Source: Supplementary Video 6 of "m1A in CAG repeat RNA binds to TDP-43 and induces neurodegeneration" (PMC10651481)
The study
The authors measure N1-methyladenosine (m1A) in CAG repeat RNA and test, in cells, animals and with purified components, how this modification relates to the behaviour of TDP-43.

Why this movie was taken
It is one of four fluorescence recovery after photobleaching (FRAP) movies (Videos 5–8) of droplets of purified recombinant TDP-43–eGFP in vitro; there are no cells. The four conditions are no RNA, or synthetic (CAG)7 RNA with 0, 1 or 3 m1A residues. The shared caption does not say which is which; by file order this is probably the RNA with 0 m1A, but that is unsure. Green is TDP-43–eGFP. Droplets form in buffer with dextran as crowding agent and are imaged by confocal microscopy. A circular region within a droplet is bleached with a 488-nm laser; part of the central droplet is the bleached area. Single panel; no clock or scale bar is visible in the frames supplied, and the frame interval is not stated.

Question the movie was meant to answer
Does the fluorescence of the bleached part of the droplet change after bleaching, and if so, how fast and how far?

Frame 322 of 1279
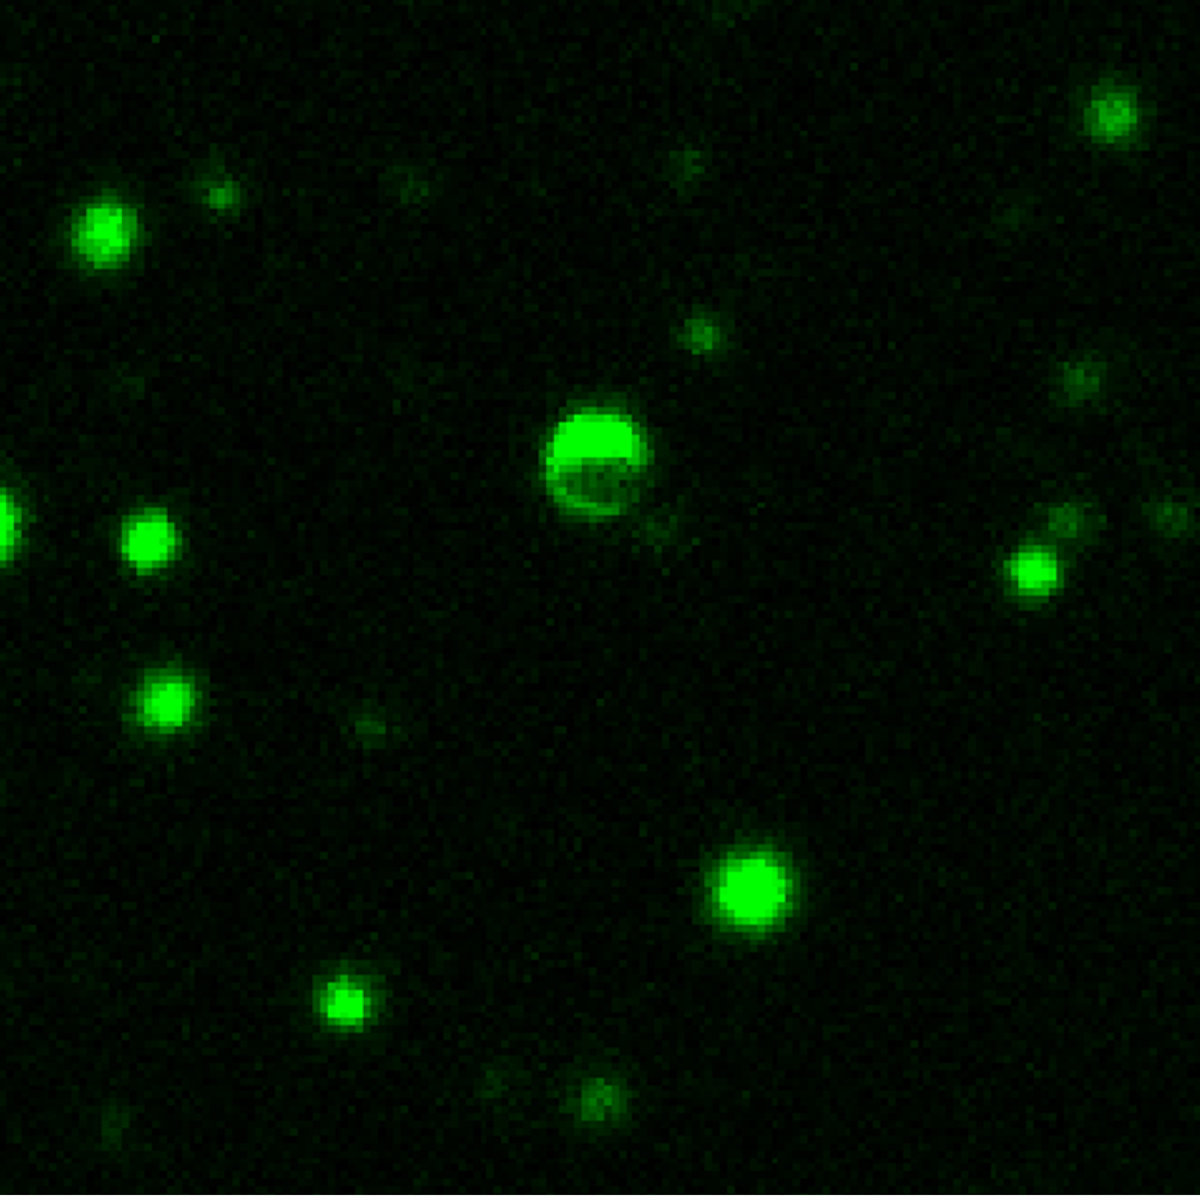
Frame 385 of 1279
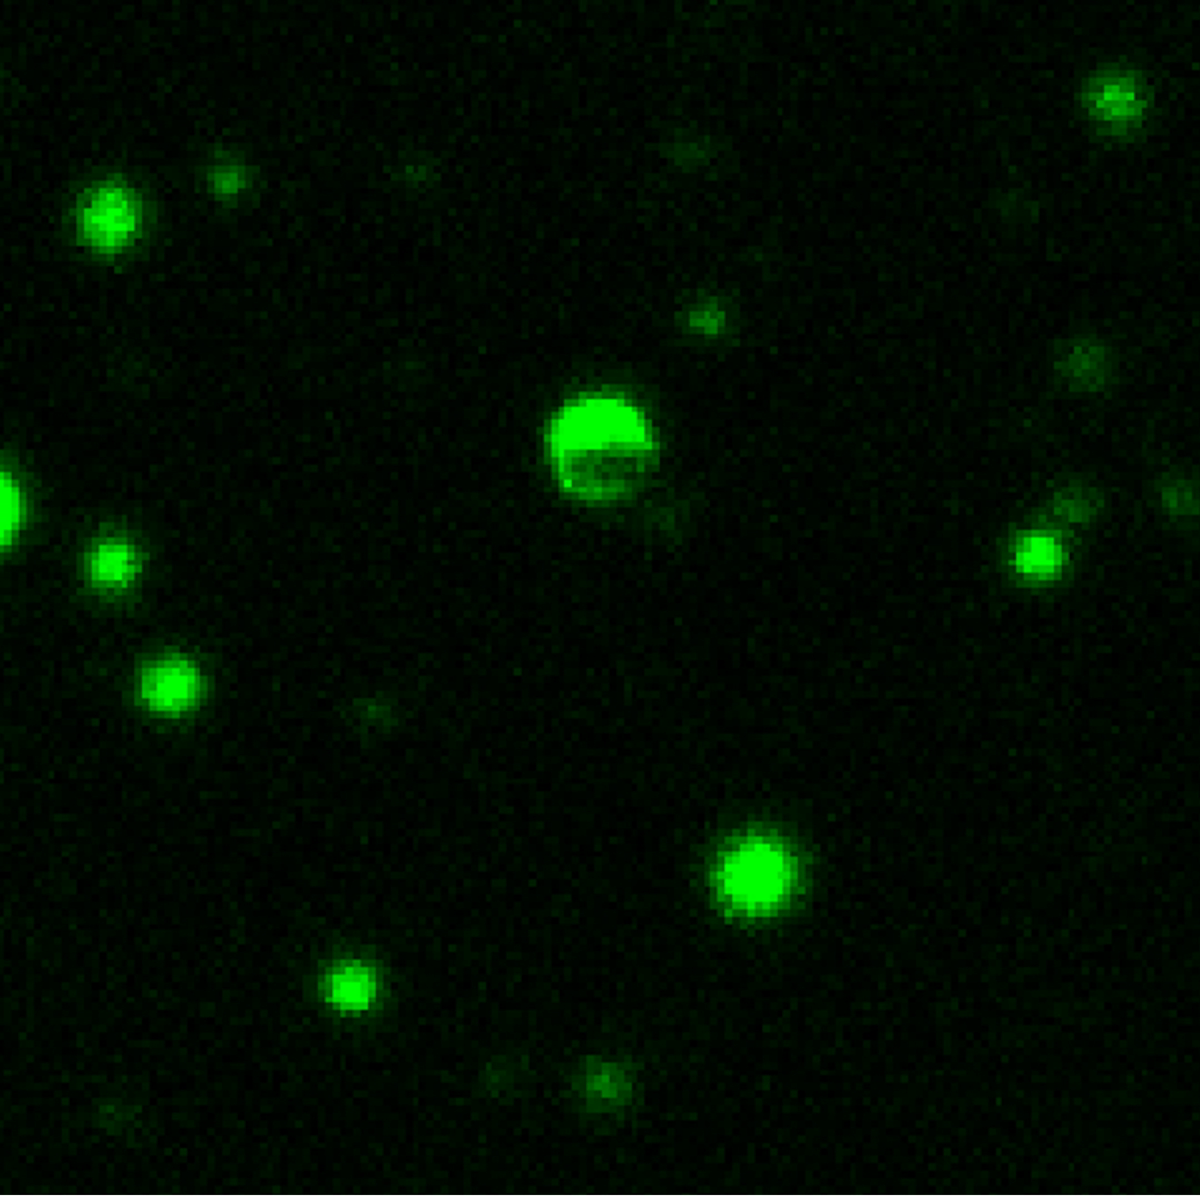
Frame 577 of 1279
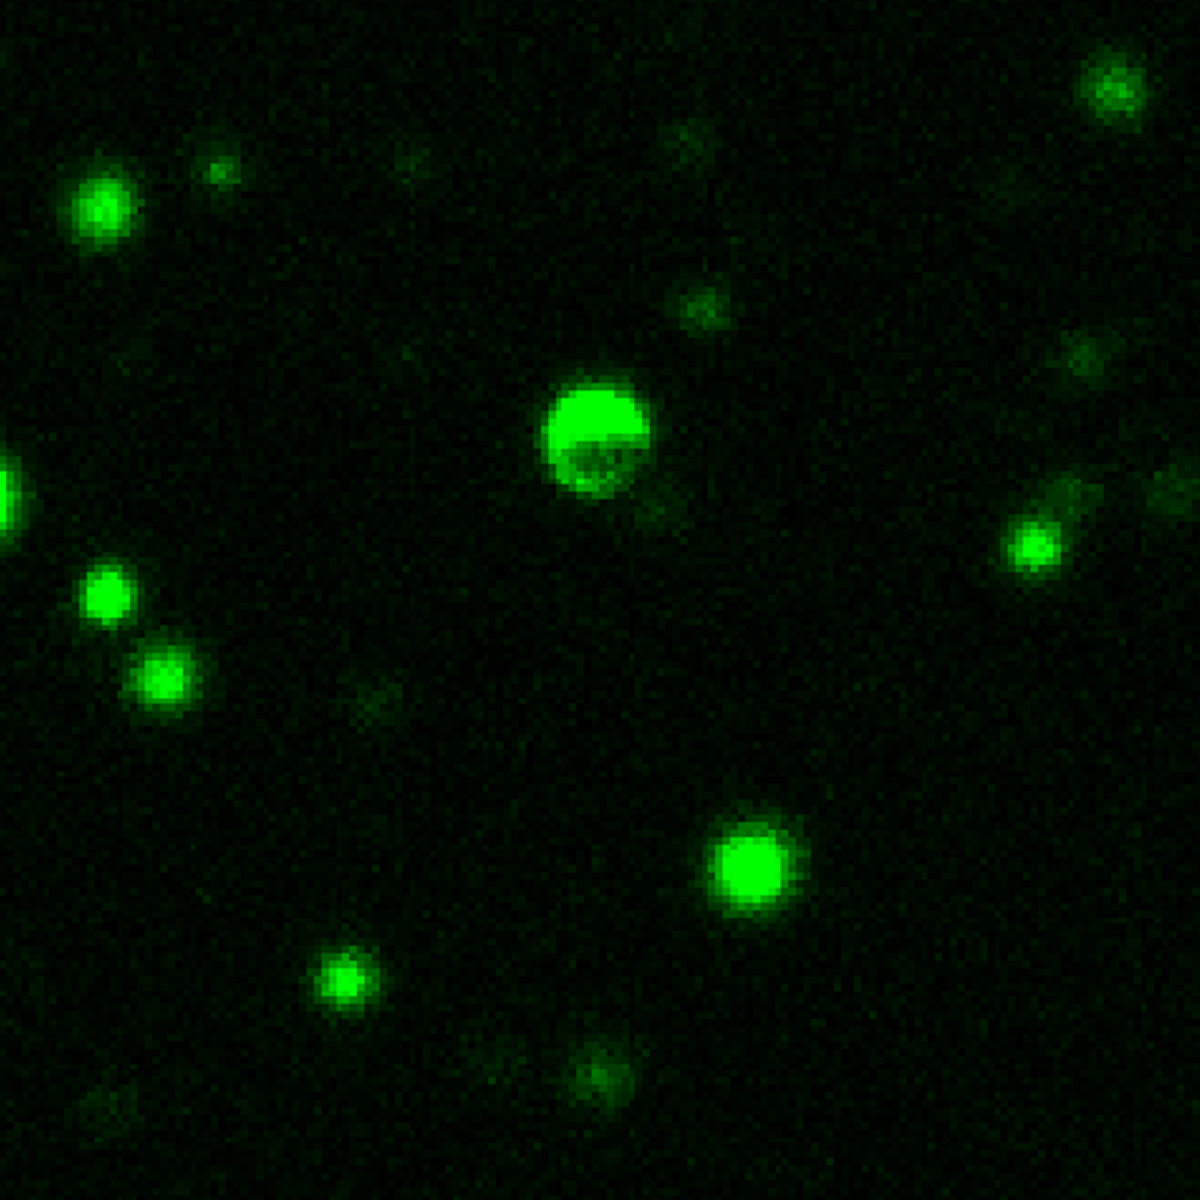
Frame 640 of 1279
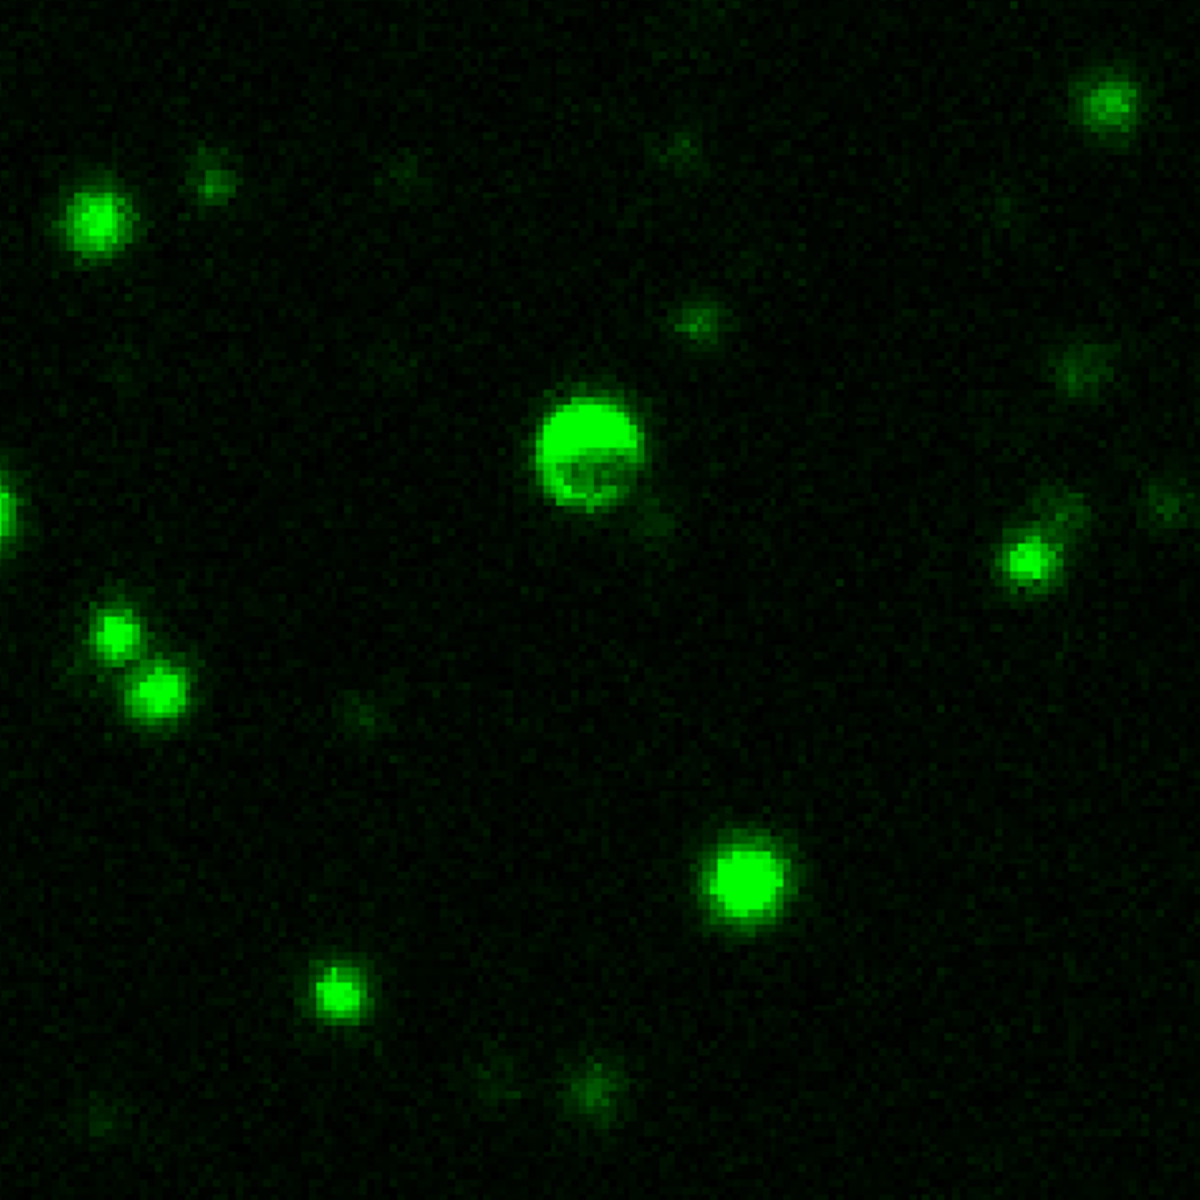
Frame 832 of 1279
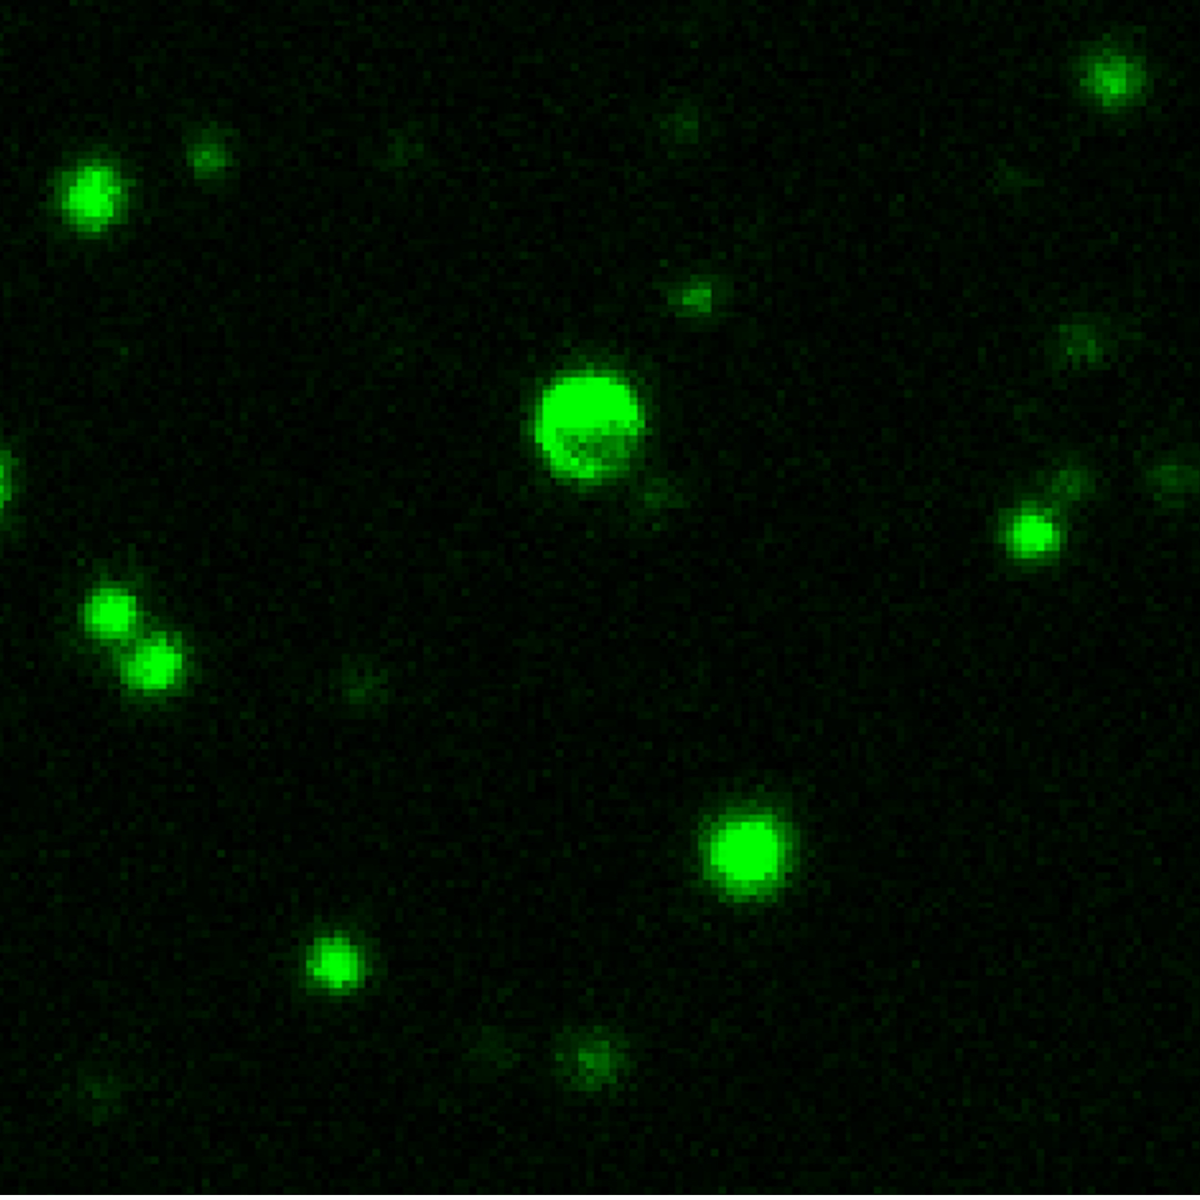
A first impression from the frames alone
The last dark material lies against or near the bright half, while the far outer rim fills earlier. Seen: the rim farthest from the bright half is less dark than the core from frame 1. By frames 832-1090 it nearly matches the bright half, while a dim band or wedge remains just under the sharp border, and part of this is left at 1216. Established: if the bright half were the main supplier, the strip beside it should fill first and the outer edge last. Inference: protein may enter through the droplet surface from the dilute phase, or from above and below the focal plane, faster than it crosses the interior. A surface layer more mobile than the interior would also fit. The plainest alternative is a bleach that was deepest near the middle, because the rim started brighter and reached the display ceiling first.

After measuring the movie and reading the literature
Bleached droplet's far edge refills before its middle
In one of four filmed TDP-43 droplets, the bleached half refills sooner along its outer edge than in its middle, so the bright half next to it is probably not the main supplier, but the movies cannot show whether new protein enters from outside or bleached GFP partly switches back on.

A half-bleached liquid droplet that refills mainly by mixing inside should brighten first beside its bright half and last at the far edge. In this one droplet (1 of 4 filmed) the far edge is not last. The experiments that would identify the cause, a whole-droplet bleach, unsaturated raw data and a control for GFP returning from a dark state, cannot be done from the movie.

The file holds 20 distinct images. Between images 5 and 10 the rim is ahead of the core in fractional gain by 0.31 on the left, 0.16 in the middle and 0.14 on the right; a simulated uniform recovery measured the same way stays within about 0.08 of zero. So the lead is more than the brighter start the first reader worried about. It also survives alignment on neighbouring droplets. It weakens if the hidden true plateau is much higher than the display ceiling: at 600 only the middle sector is clear.

Two parts of the description fail. The strip beside the border is level with the core, not later. And the rim is lopsided: its lower-left part gains about four times faster than its right flank, which is no faster than the right core. The remnant is a right-hand wedge. An uneven bleach is part of the story.

Diffusion from the bright half alone, started from the measured first images, fails at the far edge (76-101 predicted, 194 seen). Surface entry does better, but uniform recovery fits as well under one assumed plateau, and no model puts the remnant far enough right.

The best evidence for outside supply is from another droplet, in Video 5, which is nearly unsaturated. Its total rises 1.40-fold by mid-movie against 1.01-1.06 in eight neighbours, and its unbleached half brightens. Mixing inside cannot do that; exchange with the dilute phase can, and dark-state return could explain part. Yet Video 5 refills nearly evenly, and the band in Video 7 fills from its bright borders with no lead at its ends. Rim-first filling is therefore not shown to be general.

Extended Data Fig. 7e shows this droplet, with a brighter rim and a dark patch at 5-15 s; the paper plots only mean curves. Half-bleach tests of mixing versus exchange, and outside-in refilling, are established.

Verdict: a real but modest, lopsided pattern in one droplet near the resolution limit, fitting known condensate exchange plus an uneven bleach. Its use is as a caution that this FRAP curve may not measure internal fluidity alone.

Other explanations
1. Uneven bleach plus spatially uniform recovery (GFP dark-state return, or supply from above and below), 33%. For: uneven start; uniform-only rmse 33.8 against 34.5 for surface entry at the lowest plateau; border and core recover equally; Video 5 nearly flat; GFP photoswitching is a known FRAP artefact. Against: rim lead lies outside the uniform control in all sectors at plateaus 246 and 400, but at 600 only in the middle.
2. Plain lateral diffusion from the bright half with the measured bleach profile, 5%. Against: a check. A contribution from the less-bleached left crescent is possible; the left border strip is slightly ahead of the core.
3. Out-of-plane tilt, roll or internal flow from the left, 10%. For: left-right gradient; bright outline appears to grow (top radius about 50 to 55 px, large neighbour 38 throughout). Against: no retreat of the right border, so no in-plane rotation; out-of-plane roll untestable.
4. Mobile surface shell around a slow core, 2%. Against: right flank lags; near resolution.
Saturation alone: rejected for the early images, since the compared zones were below the ceiling; it does limit the normalisation.

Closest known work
Nearest: PMC9758202 (passages read): half-bleach FRAP, where a dip in the unbleached half reports preferential internal mixing and a weak dip reports exchange with the surroundings. Same geometry and logic; it compares halves rather than border strip and rim. Left as new: only the local map in one TDP-43 droplet.
PMC8580480 (passages read): theory and data for whole-droplet bleaches refilling inward from the interface; warns of optical artefacts near the boundary and notes a small fast uniform recovery of unknown cause. Same outside-in process, different bleach.
PMC13645380 (passages read): rate-limiting steps of condensate exchange, including interface resistance; not half-bleach maps.
PMC11424094 (abstract only): exchange limited by dilute phase, dense phase or interface.
PMC4169462 (passages read): reversible GFP photoswitching mimicking FRAP recovery, the main rival.
Four condensate searches showed no title or opening reporting rim-first refilling of half-bleached TDP-43 droplets.

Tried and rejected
Border strip later than core: tested, not supported. Contour alignment in Video 5 was biased while its bleached half was dim (fitted radius 37 to 46 px) and was redone on neighbours; the first attempt at that failed on a software argument. Main-movie totals not used as proof (up to 15% of pixels at the ceiling). Video 5's late rise set aside because neighbours also brighten then (median 1.27); the mid-movie value was used. Diffusion coefficients in physical units dropped: no frame interval. Video 8 totals dropped: merged neighbour. In-plane rotation rejected.

